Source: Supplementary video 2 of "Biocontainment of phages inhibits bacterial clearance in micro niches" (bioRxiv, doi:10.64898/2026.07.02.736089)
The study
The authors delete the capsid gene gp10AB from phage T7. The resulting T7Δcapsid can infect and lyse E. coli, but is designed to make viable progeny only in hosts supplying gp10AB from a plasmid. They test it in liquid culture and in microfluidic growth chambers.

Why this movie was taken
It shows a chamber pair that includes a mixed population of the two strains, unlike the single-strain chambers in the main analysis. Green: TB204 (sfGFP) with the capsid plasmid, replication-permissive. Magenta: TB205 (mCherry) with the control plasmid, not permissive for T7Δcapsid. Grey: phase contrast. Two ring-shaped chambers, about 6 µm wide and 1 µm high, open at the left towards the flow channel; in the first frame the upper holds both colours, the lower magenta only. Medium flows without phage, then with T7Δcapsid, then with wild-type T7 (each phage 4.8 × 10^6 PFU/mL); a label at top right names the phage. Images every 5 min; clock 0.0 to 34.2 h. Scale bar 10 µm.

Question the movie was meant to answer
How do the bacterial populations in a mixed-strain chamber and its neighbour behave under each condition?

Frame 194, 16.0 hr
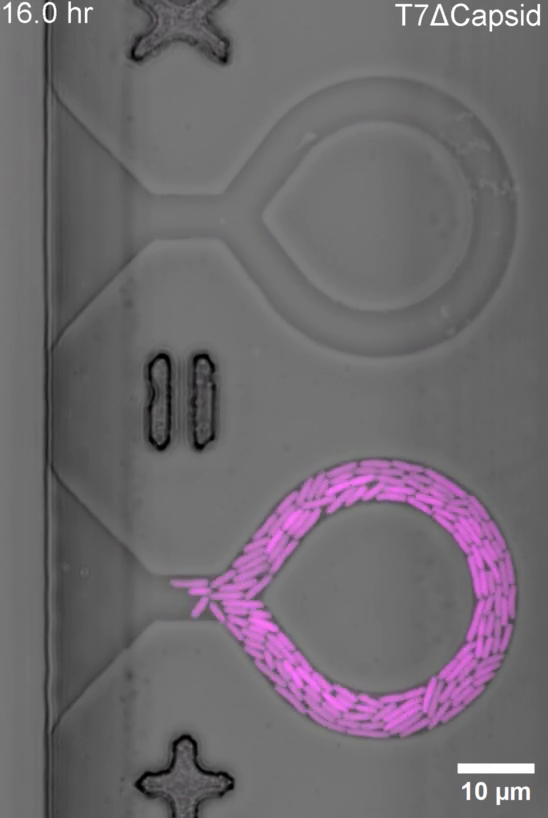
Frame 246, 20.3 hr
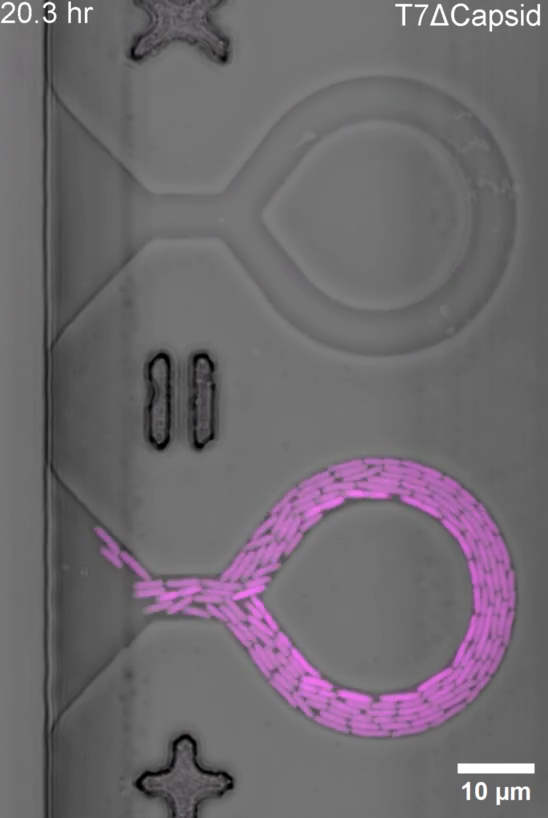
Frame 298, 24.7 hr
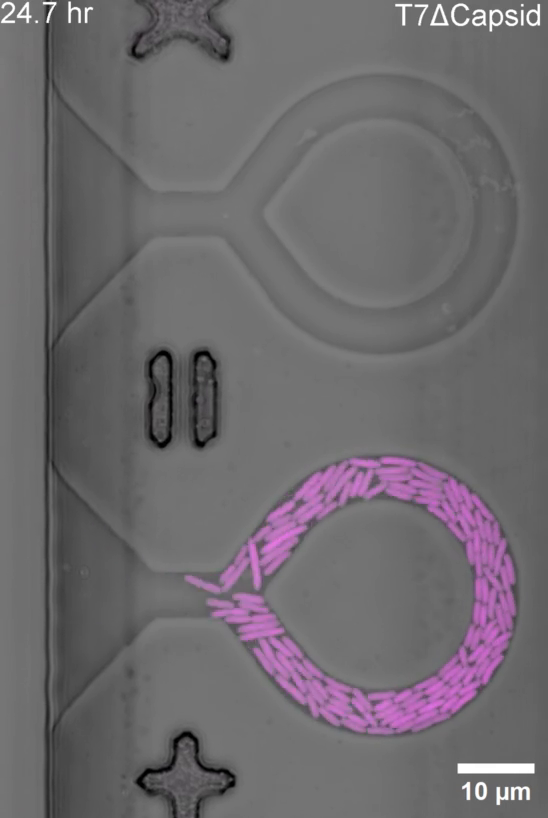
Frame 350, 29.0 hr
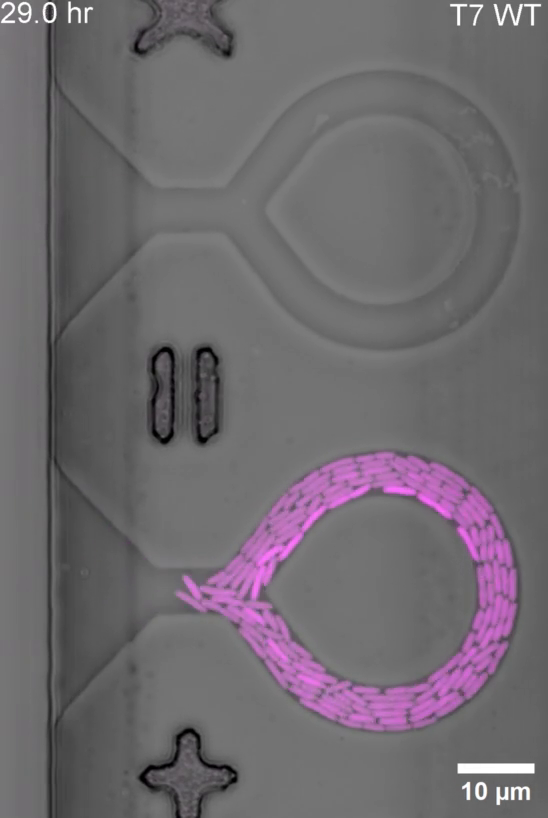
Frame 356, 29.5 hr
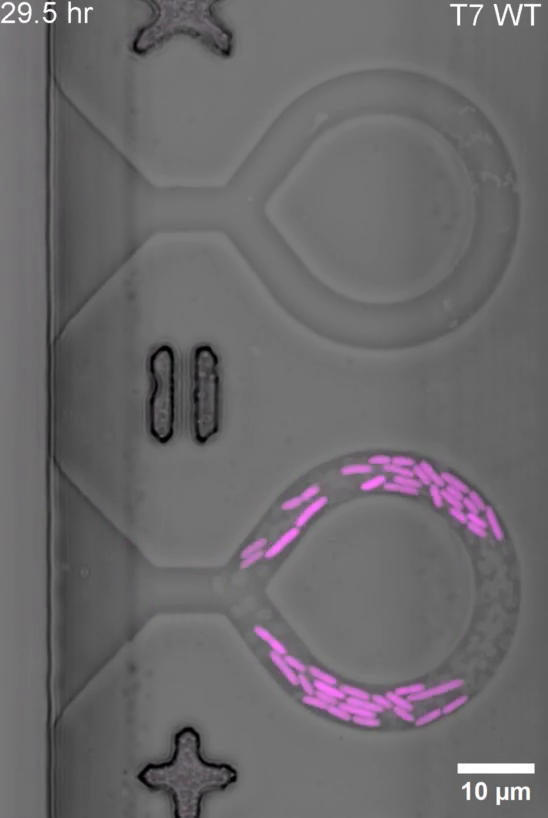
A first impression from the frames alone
Exported TB205 cells consistently trail toward the mixed chamber, suggesting that the TB205-only chamber lies upstream and was never downstream of the mixed chamber's lysis. In the sampled frames at 20.3, 20.5, 22.4, 23.4, 24.4, 26.3, 27.3 and 28.3 h, TB205 cells leaving the neck lie along the funnel wall on the mixed-chamber side, not the opposite wall. Single TB205 cells also appear in the mixed chamber's funnel (21.1 h in the notes, and again at 29.3 h). At 3.9 h a long mCherry filament enters from the other end of the channel with its free tip pointing the same way. Inference: medium flows from the TB205-only chamber toward the mixed chamber. If so, phage released by the dying mixed population was carried away from TB205, and TB205's survival next door says little about resisting phage released by a neighbour. This changes my earlier reading that such phage was diluted or met a dead end.

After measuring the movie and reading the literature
Escaping cells show which chamber is upstream
In 17 of 19 episodes, cells escaping the all-magenta chamber lay on the side facing the dying mixed chamber, which suggests that the survivors sat upstream; in the authors' other movie, six of six magenta chambers judged to lie downstream of a dying green partner survived as well, so flow order alone does not explain survival.

What could not be tested comes first: there is no tracer, device record or phage measurement, so flow is read from cells in both movies, and how much released phage reached any neighbour is unknown.

Bacteria in these rings are pushed out of the neck and swept off, so an escaping cell works as a tracer. Detached TB205 cells lay on the mixed-chamber side in 17 of 19 episodes. Attached cells lean the same way in both funnels, 110 v 3 and 18 v 0. A streamer enters with its free tip pointing the same way, and TB205 cells appear in the emptied mixed funnel. The observation stands, with exceptions at frames 180 and 299, and begins well before 20 h.

Supplementary video 1 supports reading this as flow direction. A green streamer in panel 7 trails along one funnel wall and continues that way in the channel. Six panels give 49 right-hand episodes and no left; panels 6 and 8, with mirror-reversed letters, give 14 left and 2 right. Panel 3, also mirrored, is weak: one detached cell against, two attached trails for, by eye. So the TB205-only chamber here was probably upstream, and this pair does not test resistance to phage from its mixed neighbour.

The wider claim, that survival next door says little, does not carry over to the study. Six of nine TB205 chambers in video 1 appear downstream of a TB204 partner. All six partners cleared and all six TB205 chambers persisted, mean occupancy 0.93-0.98 before and 0.92-0.98 after. The same measure falls to 0.006 or less after wild-type T7. In contrast, TB205 inside the mixed chamber was lost, but that is a single chamber.

Two results go against a clean story. Downstream panel 2 lost much of its TB205 at about 19 and 26 h and regrew, which I had first misread as display brightness. And in five of six downstream chambers the lowest occupancy around partner clearance was below the phage-free minimum, though brief dips also occur upstream and without phage. A modest downstream effect is not excluded; the mechanism of survival is not tested.

The paper describes wash-out and plots all nine pairs but never says which chamber is upstream. The nearest other paper opened, PMC11831127, moves effluent between separate devices. What remains new is the ordering of these pairs along the flow: a caveat for one movie and a small, unreported control in the other.

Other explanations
1. Funnel eddy reverses the apparent direction. For: a deep side cavity can recirculate (established knowledge); funnel depth and flow were not measured. Against: video 1 panel 7 streamer; here the streamer moves up the channel and in along the near wall. About 5%.
2. Asymmetric neck or adhesion to one wall. For: some cells rest for several frames (62-65, 237-242). Against: shared by both funnels and 14 of 15 scored chambers, reversed in mirrored panels 6 and 8. About 3%.
3. Brief flow reversal. For: frames 180 and 299 here; panel 3 frame 274 and panel 8 frames 184-186, 201-204 in video 1, all on the wrong wall. Against: a TB205 cell at frame 255 lies on this same near wall in the emptied mixed funnel, so arrivals from upstream can land there; origin of the others unproved. About 2%.
4. First reader's earlier view, neighbour phage diluted or met a dead end. Not tested by this pair; in video 1 it remains open why six of six downstream chambers survived. Too little phage may have arrived.

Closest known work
Nearest: the source preprint (read), same device, TB205 survival beside lysing TB204; it does not order chambers along the flow. What is left as new is that ordering.
PMC11831127 (opened in passages): effluent of upstream chambers inoculated into new downstream chambers, lambda and T7; same idea of downstream carriage, but separate devices and replicating phage.
PMC10746221 (opened in passages): E. coli perfused with T7, survival linked to compression; I saw no neighbour comparison in those passages.
PMC10718426 (opened in passages): cells expelled from open microchannels; model, no phage in those passages.
PMC13324545 (not opened; listing): connected niches with T4r gradients.

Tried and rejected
Correction: I first put the panel 2 TB205 value of 0.36 at frame 320 down to display brightness. That was wrong. Frames show real partial emptying, at 228-230 and 316-320 (occupancy 0.34 at 318), with regrowth by 330. It is a downstream chamber. The losses come about 9 and 16 h after its partner cleared; lysis or bulk wash-out cannot be told apart.
The a check occupancy threshold scaled with brightness and read high in emptied chambers, so I replaced it by an absolute threshold; that falls to 0.000-0.006 in all nine after wild-type T7.
Minima around partner clearance (24 frames before to 60 after) were 0.76-0.80 in the six downstream chambers, below the pre-phage minimum in five of six (0.83-0.91) but not panel 5 (0.74); upstream 0.84, 0.92, 0.66 v 0.86, 0.90, 0.53. A small effect downstream is not excluded.
This movie's TB205-only chamber: minimum 0.79 during neighbour lysis v 0.80 phage-free, no effect seen.
Wild-type clearance, downstream v upstream: p = 0.09, n = 6 and 3, not claimed.
'17 of 18 chambers' in my first draft was partly by eye; the count gives 14 of 15. 'Never downstream of lysis' is too broad: a streamer and cells enter from further upstream.

